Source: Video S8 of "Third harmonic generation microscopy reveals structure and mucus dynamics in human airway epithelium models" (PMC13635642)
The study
The authors use label-free third harmonic generation (THG) microscopy, with 1,300 nm femtosecond excitation, to image human bronchial epithelium and its overlying mucus in air-liquid interface cultures (primary cells on a porous membrane; the epithelium contains ciliated, goblet and basal cells).

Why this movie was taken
It accompanies a comparison of two lasers used on the same epithelial region, a 1 MHz source (2.1 mW) and then an 80 MHz source (36.0 mW), with imaging over 21 min. This is a brightfield video of that region and its surroundings, taken after the 80 MHz scanning. There is no stain or fluorescent marker; grey levels are transmitted-light contrast. Single panel with two fixed dashed outlines, a red square and an irregular white line. The caption calls the white one the scanned region and the red one its adjacent area, but the red square is about 200 µm wide, like the scan field given elsewhere in the paper, so the labels may be swapped. Donor and frame interval are not stated. Scale bar 50 µm.

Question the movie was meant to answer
What is the state of ciliary activity in and around the laser-scanned region?

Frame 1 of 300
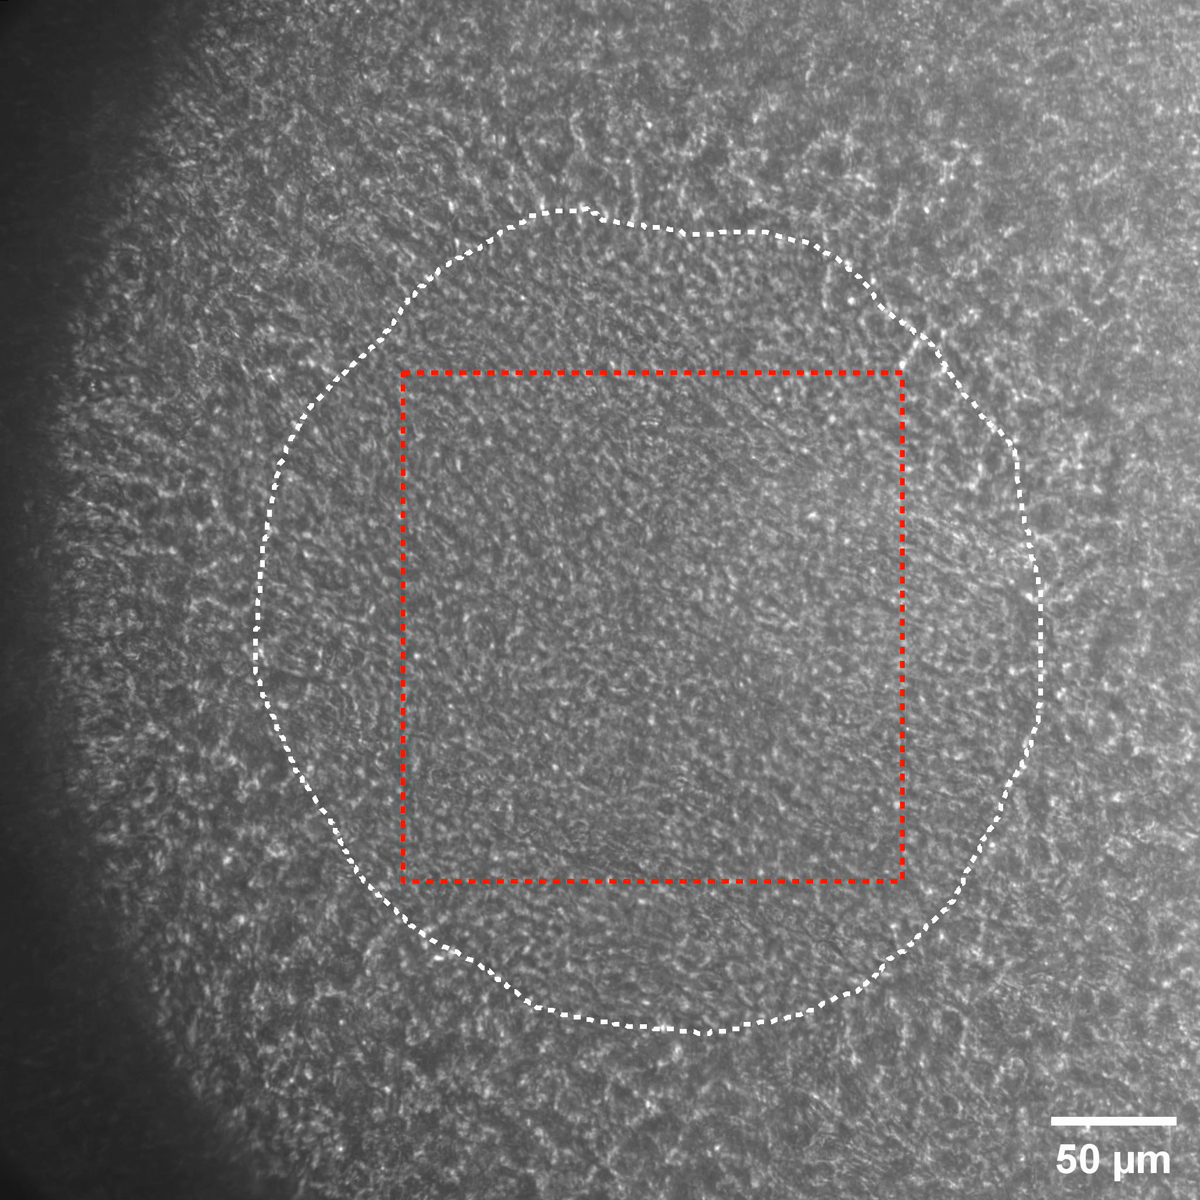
This is a cultured human bronchial epithelium, where multiciliated and mucus-secreting goblet cells face the air and basal cells lie beneath as progenitors. Each ciliated cell carries a couple of hundred motile cilia. Dynein motors, fuelled by ATP, slide the axonemal microtubules to bend them, typically around 10 times per second in healthy airway. Together the cilia push mucus along, so beating is a sensitive readout of cell health. The movie asks whether it survives 80 MHz scanning at 36 mW, where light absorbed by water may heat the tissue.

The epithelium is still a continuous sheet, with no gap or obvious mass detachment, but its surface already differs regionally. Outside the white outline the apical surface has coarse, bright relief, in places a network suggesting cell borders and ciliary tufts; inside, it is finer and more even, with short aligned streaks, notably toward the right edge. This altered patch, about 320 µm across, surrounds the 200 µm square by roughly 60 µm on every side. If the square was the scanned field, the effect probably spread beyond it, as heat would, though altered mucus or a focus difference could also contribute. One still frame cannot show beating: the smooth texture could mean stalled, flattened or lost cilia, so motion must decide.

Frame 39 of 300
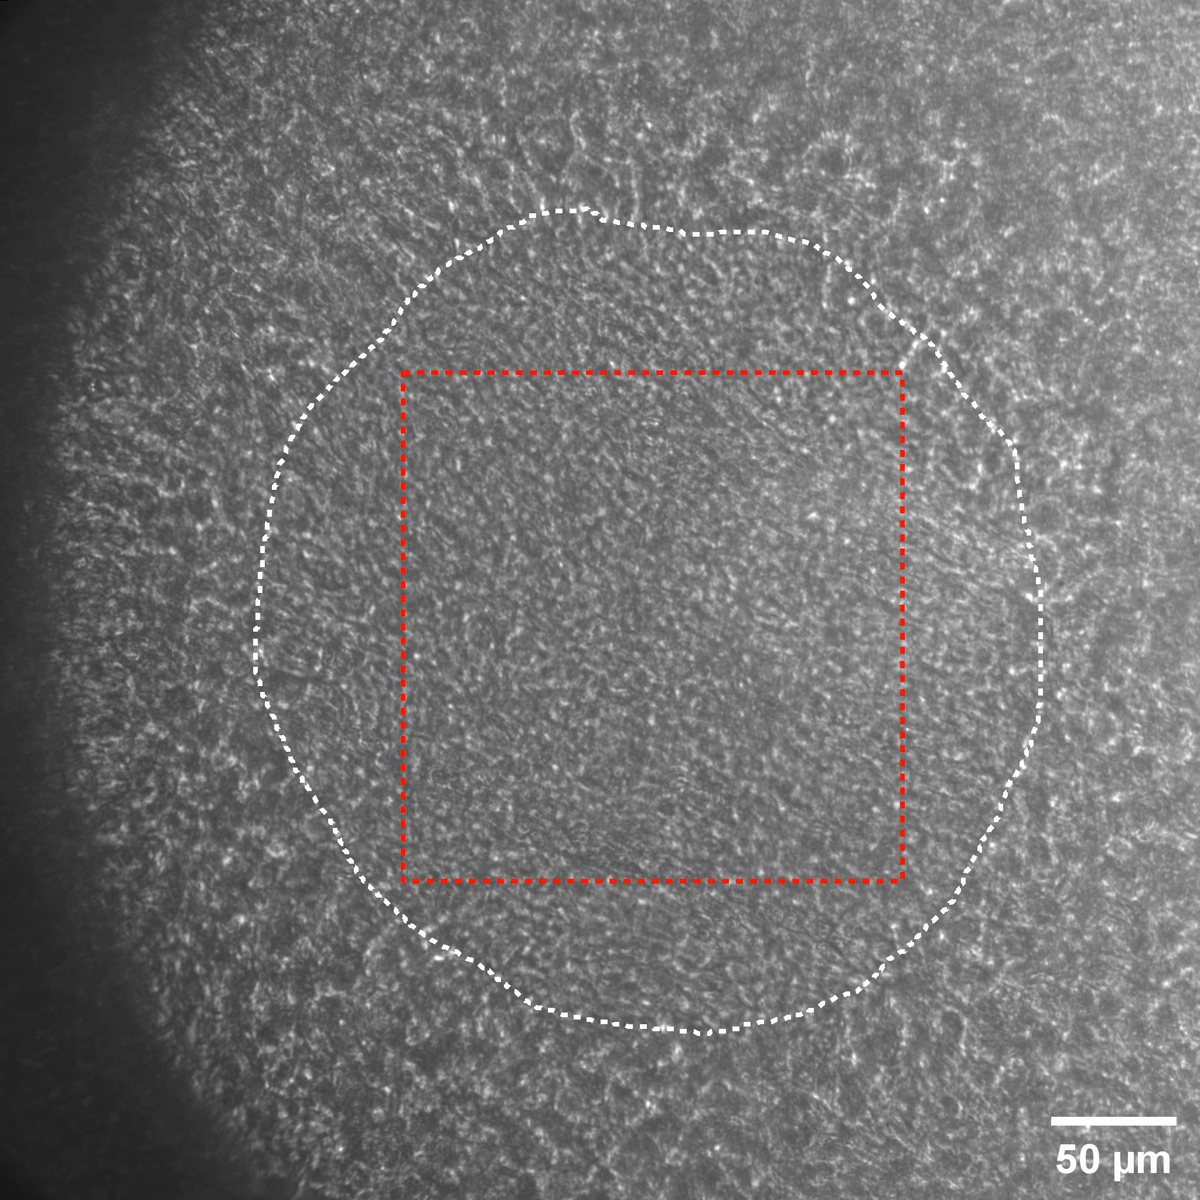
Cilia are beating outside the white outline while the surface inside it stands still. Around most of the outline, and strongly above it and to its right, bright points on the apical surface brighten and dim from one frame to the next, returning every two to two and a half frames. Dynein-driven strokes would do this, because cilia swing through the light in a steady cycle; camera noise has no such rhythm. Inside the square the frame-to-frame change is about a fifth as large, with no comparable rhythm.

Poor focus does not explain the quiet patch, since its specks and streaks are sharp enough to show a stroke. The coarse network outside is therefore the living, beating surface, at least in part, with bright points flickering in place rather than travelling. Stalled or lost cilia fit best inside: heat may have impaired dynein or the axoneme, or damaged cells may have run short of ATP. Stillness alone cannot separate these. The sheet stays continuous, and no transport of mucus or debris is detectable.

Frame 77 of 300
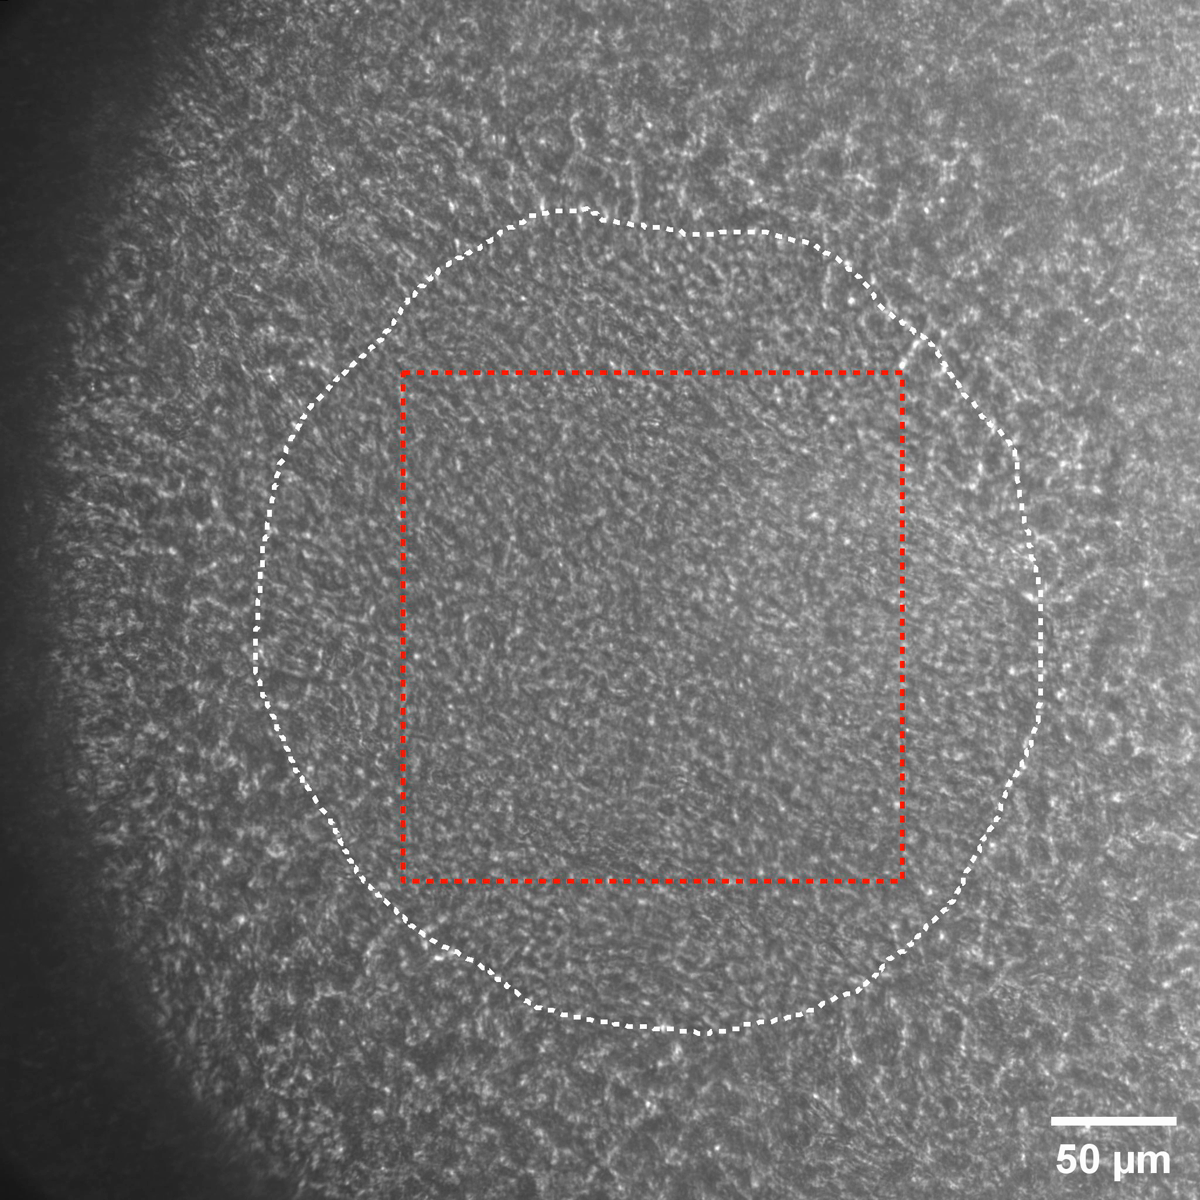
The still region is larger than the outline suggests. Cilia go on beating above the outline, to its right and beyond its lower right, but below it and toward its lower left the quiet surface continues some 60–80 µm past the line, until beating resumes near the dimly lit edge of the field. The cells there keep the coarse relief seen among beating neighbours and are in focus, so coarse texture does not by itself mean active cilia. Heat, dried mucus or a naturally cilia-poor area could each explain this extension; no pre-scan view decides.

Inside the outline no beating restarts. The fine specks and streaks are not perfectly fixed, however: in the square they have crept about 0.2 µm since the start, more than the beating surface to the right. That is far too slow for a stroke and probably reflects settling of the tissue or mucus, or a slight focus drift. No cell visibly rounds up, blebs or leaves the sheet, and the border between beating and still cells neither spreads nor shrinks.

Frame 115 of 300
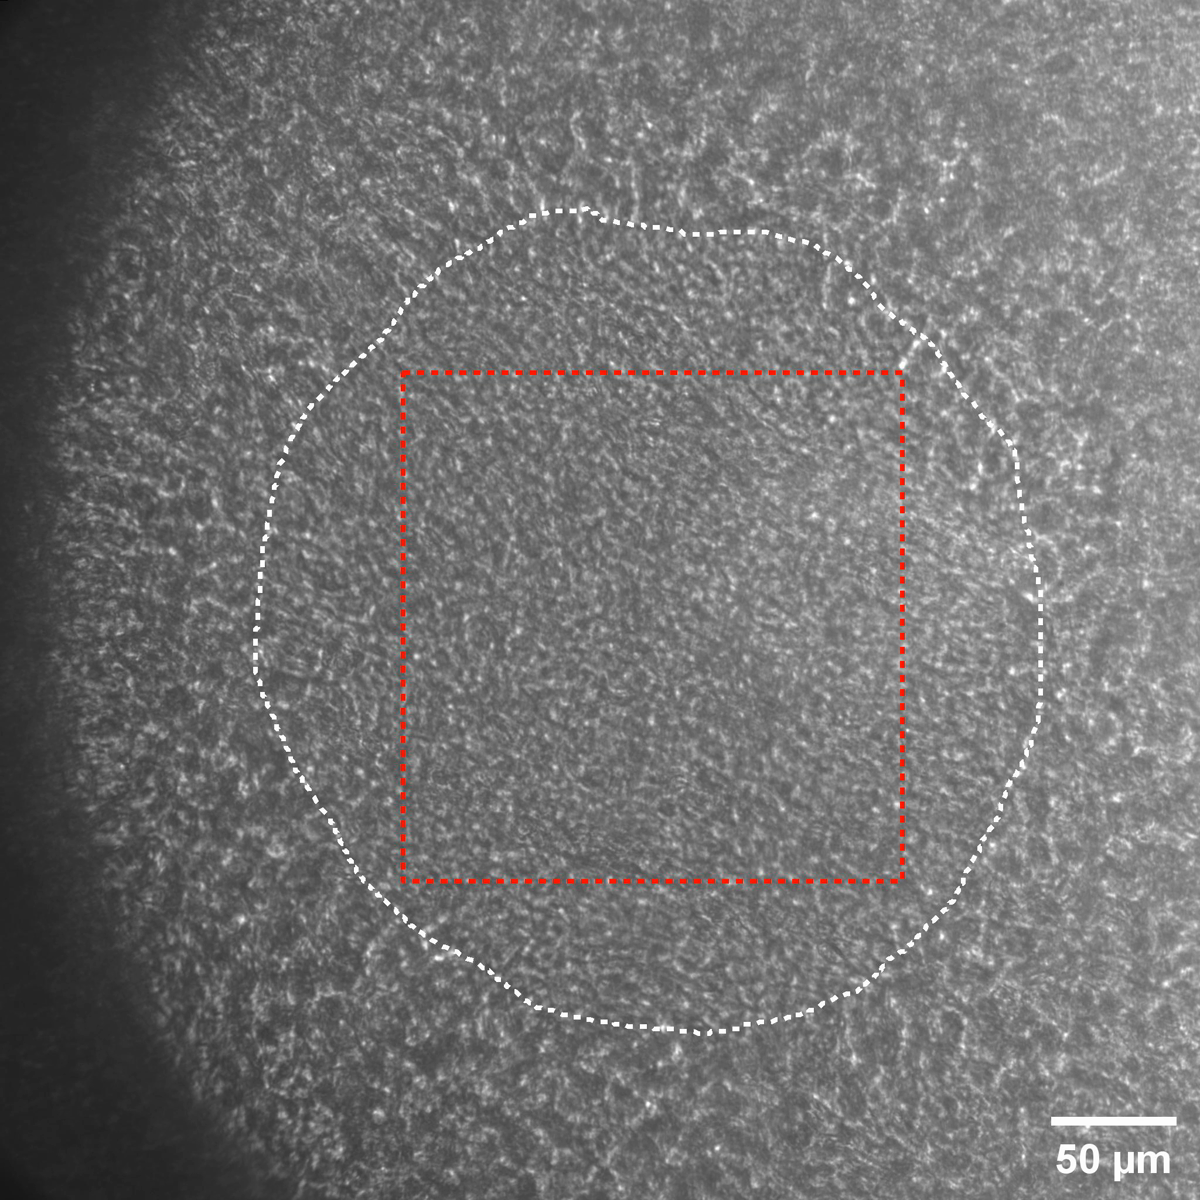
Ciliary beating falls away across the outline's upper right margin over only a few cell widths. It is vigorous 20–30 µm outside, about half as strong at the line, and drops to roughly a quarter just inside; in the square's centre it is almost absent. A faint rapid fluctuation thus survives in the margin between the outline and the square's upper right side. It could be weak residual strokes, fluid stirred by beating neighbours, or light scattered from them, and nothing here separates these.

That margin also carries coarse bright relief like that outside, yet it does not beat like it. Surface texture is therefore a poor proxy for ciliary activity, and probably reflects mucus, cell relief or focus as well. A narrow transition suits a threshold, where cells just past a critical dose of heat or drying lose motility while neighbours keep it.

The sheet stays continuous with no cell shed. Brightfield cannot tell living stalled cells from dead ones still attached.

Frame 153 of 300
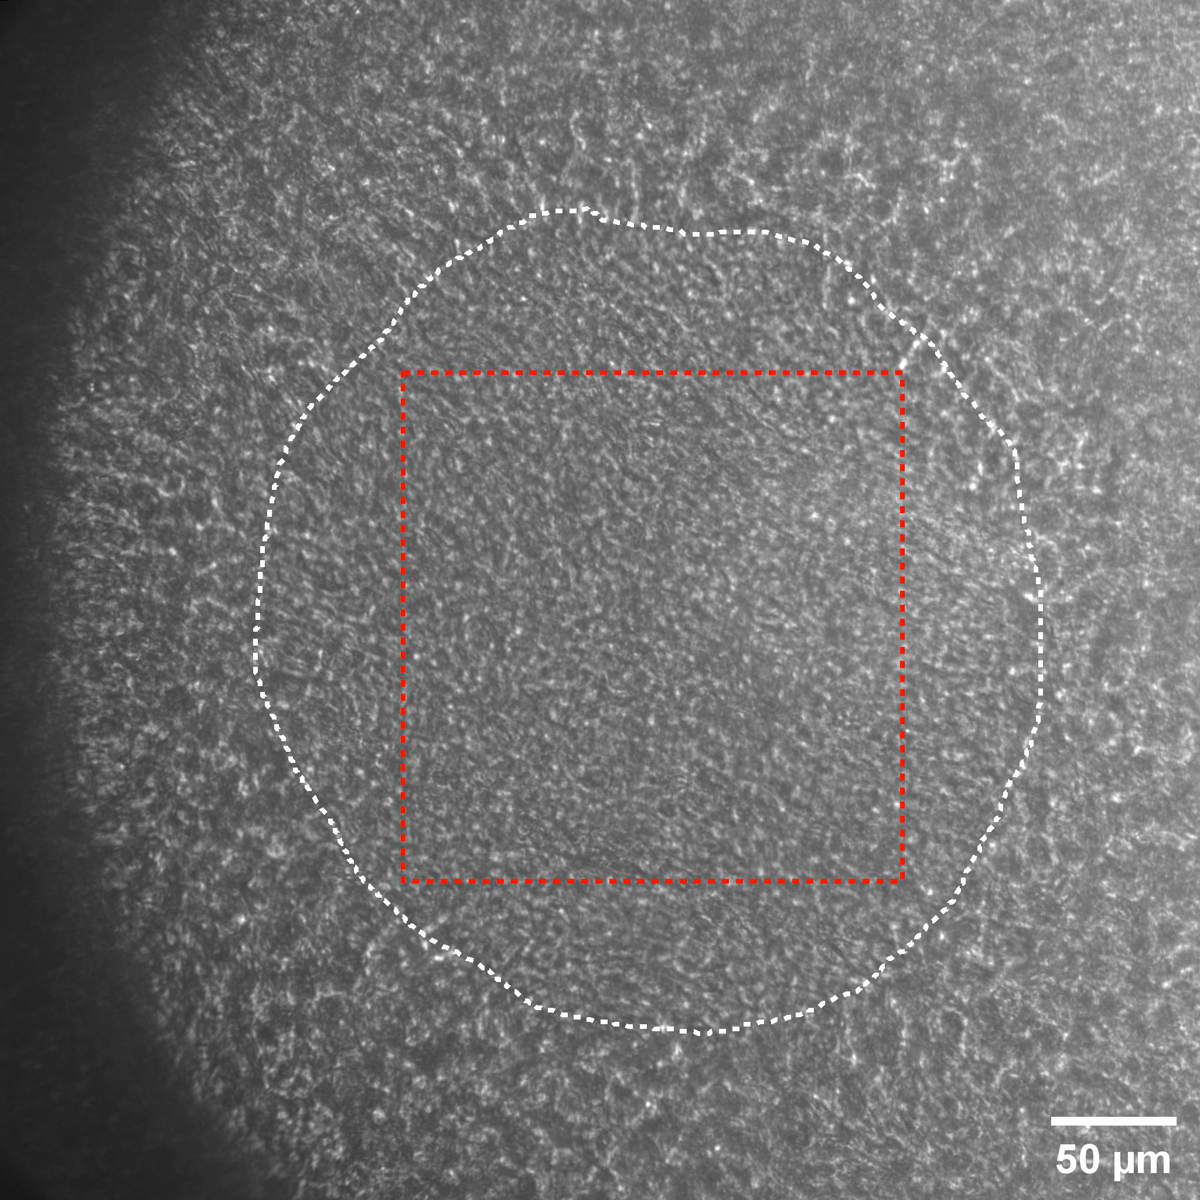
Halfway through, the cilia outside keep different local rhythms. Those above and to the right of the outline cycle roughly every two frames, while those beyond its lower right take about 2.3. Multiciliated cells each drive their own axonemes, so rates can differ from patch to patch even as the whole surface remains active. This local variety also argues against lamp flicker or vibration, which would impose one rhythm everywhere.

Inside the outline there is still no clear beating, and the patch's edge does not shift. The aligned streaks, including those crossing the square's right side, keep their direction. If they are cilia, neighbouring cells have probably stopped with their cilia lying the same way, as the shared polarity of a ciliated sheet would allow; mucus strands lying on the surface would look similar.

No cell is shed. No mucus or debris is seen moving despite the beating, perhaps because mucus is nearly transparent in brightfield, so transport cannot be judged.

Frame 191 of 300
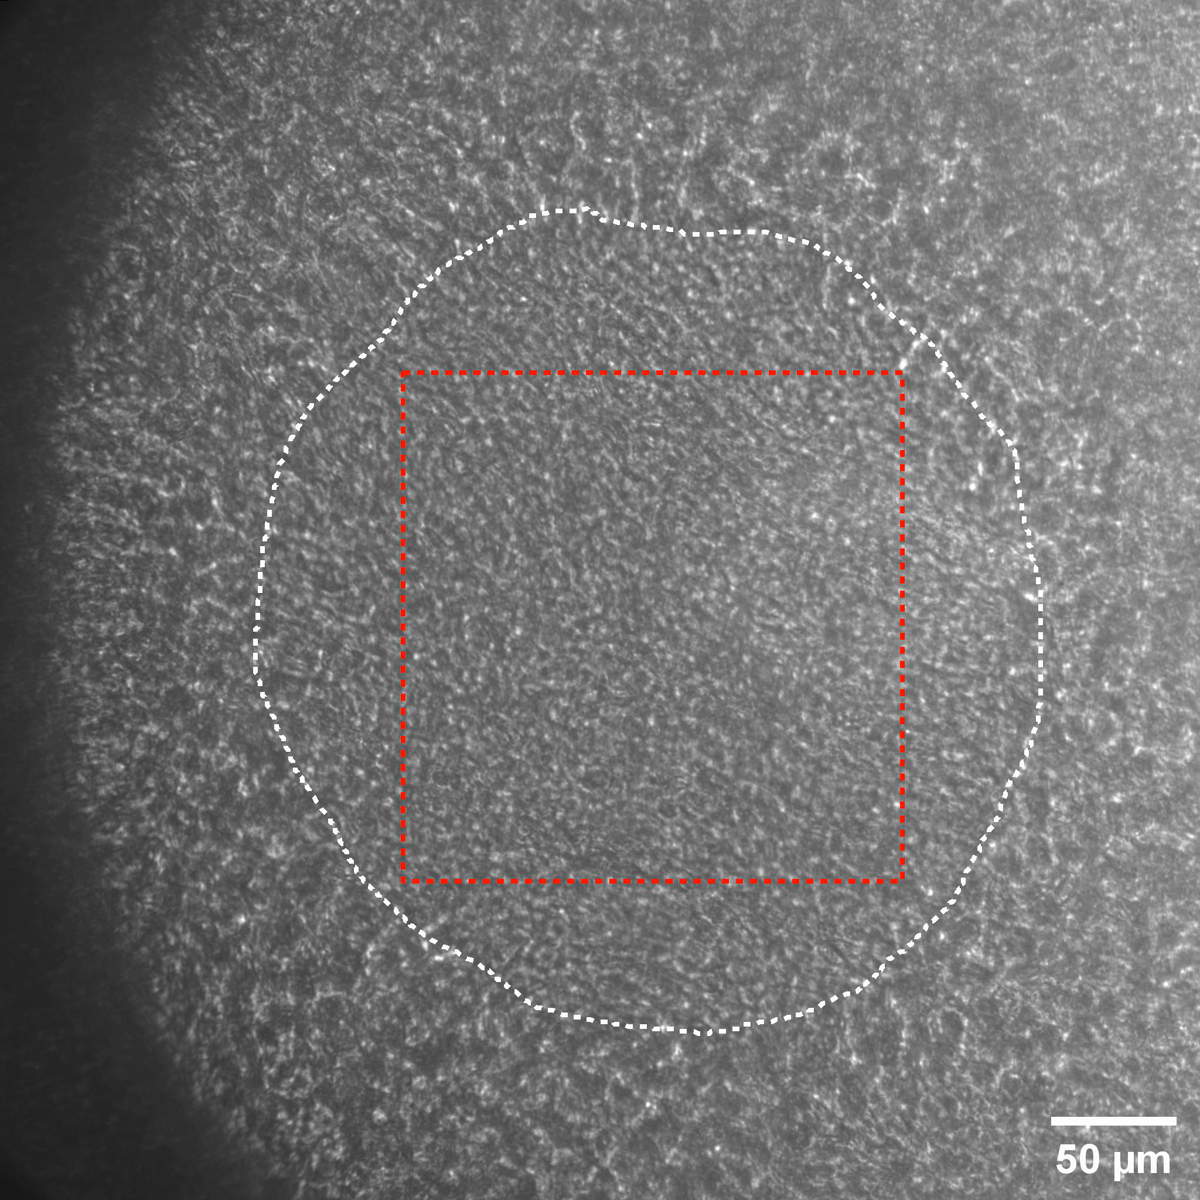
The two populations hold their states: cilia outside beat as strongly as before, and the surface inside the outline shows no recovery. Clearly beating neighbours make the loss inside local rather than a failure of the whole culture.

Heat acting on dynein or the axoneme is one possible cause; drying is another. In the companion recording of the two lasers, the layer between the air surface and the epithelium thinned by about two fifths and its mucus brightened several-fold over 21 min of 80 MHz scanning, whereas with the 1 MHz source it did not thin. Warmed mucus probably lost water, which would concentrate salt and press a stiffer layer onto the cilia. In pig airway slices, hypertonic salt stops cilia within 5 min, and mild treatment is fully reversible [PMC6052543]. Damaged axonemes or dead cells would not resume beating; these frames cannot tell which applies.

The sheet sheds no cell. Its fine texture inside has crept only about a quarter of a micrometre since the start.

